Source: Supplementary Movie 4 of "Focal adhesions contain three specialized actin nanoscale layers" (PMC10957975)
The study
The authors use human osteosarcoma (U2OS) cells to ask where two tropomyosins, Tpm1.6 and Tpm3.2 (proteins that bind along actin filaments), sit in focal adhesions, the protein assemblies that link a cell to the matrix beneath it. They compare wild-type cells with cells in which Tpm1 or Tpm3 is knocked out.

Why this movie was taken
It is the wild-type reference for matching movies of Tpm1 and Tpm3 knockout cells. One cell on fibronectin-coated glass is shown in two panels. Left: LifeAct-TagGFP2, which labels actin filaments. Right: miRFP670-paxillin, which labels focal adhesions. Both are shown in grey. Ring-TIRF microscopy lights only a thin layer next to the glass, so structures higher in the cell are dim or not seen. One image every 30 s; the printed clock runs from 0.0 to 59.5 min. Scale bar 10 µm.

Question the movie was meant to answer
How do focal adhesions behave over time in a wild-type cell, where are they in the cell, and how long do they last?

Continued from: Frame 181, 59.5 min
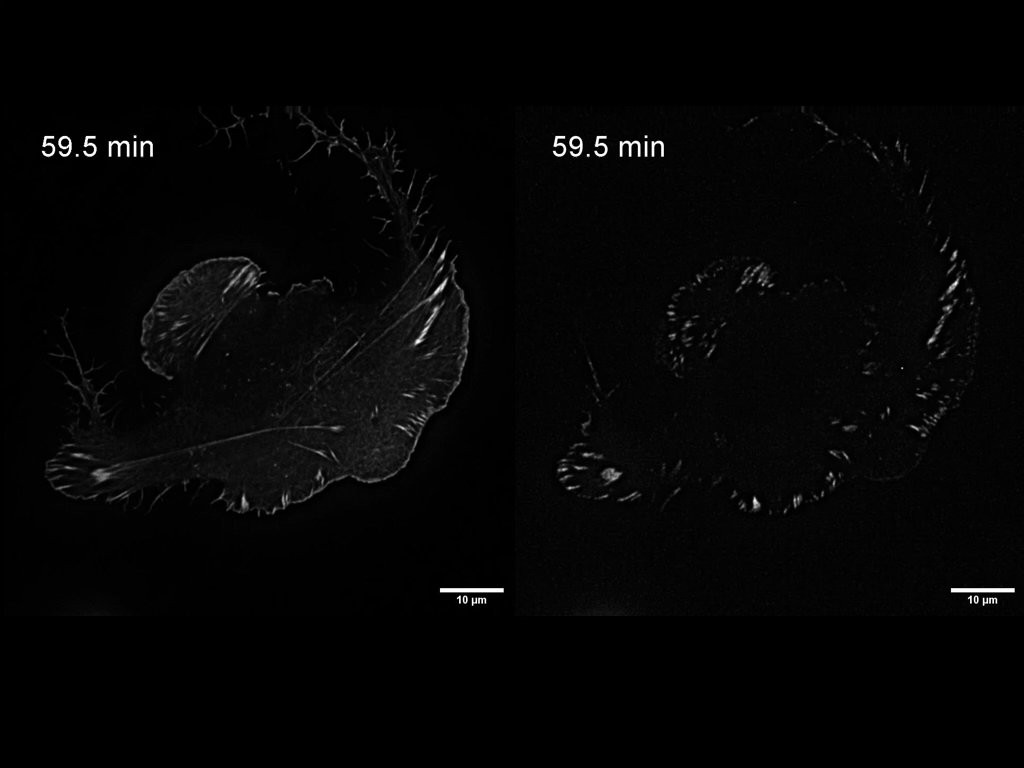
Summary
This crescent-shaped U2OS cell moves by coupling actin assembly to paxillin-containing adhesions. Lamellipodia, probably Arp2/3-driven, advance over sparse paxillin dots; where they slow, some dots become plaques joined to actin bundles, while others fade. The cell repeatedly moved its protrusion: to the lower left by 7.5 min, while the right part of the bottom edge withdrew about 2 µm; back along the bottom edge at about 9–15.5 min; to the upper right lobe by 23.5 min (roughly 1 µm/min); then into the right-hand concavities by 31.5 min. A new right-hand lobe grew from about 34 min. From 41 min a sheet opened on the concave inner border and gained its own adhesions. The upper concave margin retracted throughout, leaving branched fibres, and the upper arm thinned. Long actin bundles came and went: a faint arc at 1–5.5 min, a bundle of about 40 µm from the left flank that was clearest at 25.5–29 min and lost by 39.5 min, and from about 43 min a third that straightened, spanned nearly 40 µm between plaques by 55.5 min and was probably a ventral stress fibre. At 59.5 min the cell still protruded on two sides, held by a few strong plaques.

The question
Largely answered for this cell. Adhesions form mainly at the periphery, as dots under advancing rims and plaques along slower edges (0.0, 15.5, 31.5 min). About 40–70% of adhesion area lay within 5 µm of an edge; the zone deeper than 8 µm, a quarter to a third of the footprint, held 7–23% of it. Internal adhesions exist, but mostly because the edge moves past nearly stationary plaques. Of paxillin spots followed from frame to frame, roughly half lasted under 5 min and under a tenth lasted 30 min or more. Those that reached 1 µm² had a median of at least 21–29 min, an underestimate because about 70% were already there at the start or still there at the end. The longest-lived were a lower right plaque and the large right-side plaque, both visible from 0.0 to 59.5 min although very dim by then, and the lower left plaque, from about 10 to 59.5 min. In other U2OS cells mature adhesions lasted about 55 min on average (PMC3726642). Spot detection, merging plaques and the movie's limits blur the short lifetimes; bleaching contributes little, because some plaques stay bright while others fade. One cell gives no knockout comparison.

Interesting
First, internal adhesions had different fates: the central pair, the bottom plaques and the right-side plaque faded over tens of minutes, whereas upper lobe plaques with thick bundles brightened. Being overtaken cannot be the whole cause, since the right-side plaque began to dim at about 20–25 min, before the edge left it, and the bottom plaques lost paxillin while their bundles lengthened. Tension may decide survival: elsewhere, lowering myosin activity shortened adhesion lifetime but did not slow growth (PMC3726642). Confidence is moderate; traction microscopy or local myosin II inhibition while tracking overtaken plaques would test it.

Second, the lower left plaque became broad and blocky rather than elongated as it grew, and the long bundle later shifted to it as the neighbouring left-flank plaque faded. It may integrate pull from several directions, or be several merged adhesions. I am sure of the shape, unsure of the cause; super-resolution imaging of paxillin and actin, plus laser cutting of the bundle, could separate these.

Third, the inner border, with little adhesion before 39.5 min, built a lamellipodium while the upper arm thinned. Polarity may be shifting as tension or membrane is redistributed. The protrusion is certain, the link speculative; Rac and RhoA biosensors, longer movies and local photoactivation of Rac would test it.

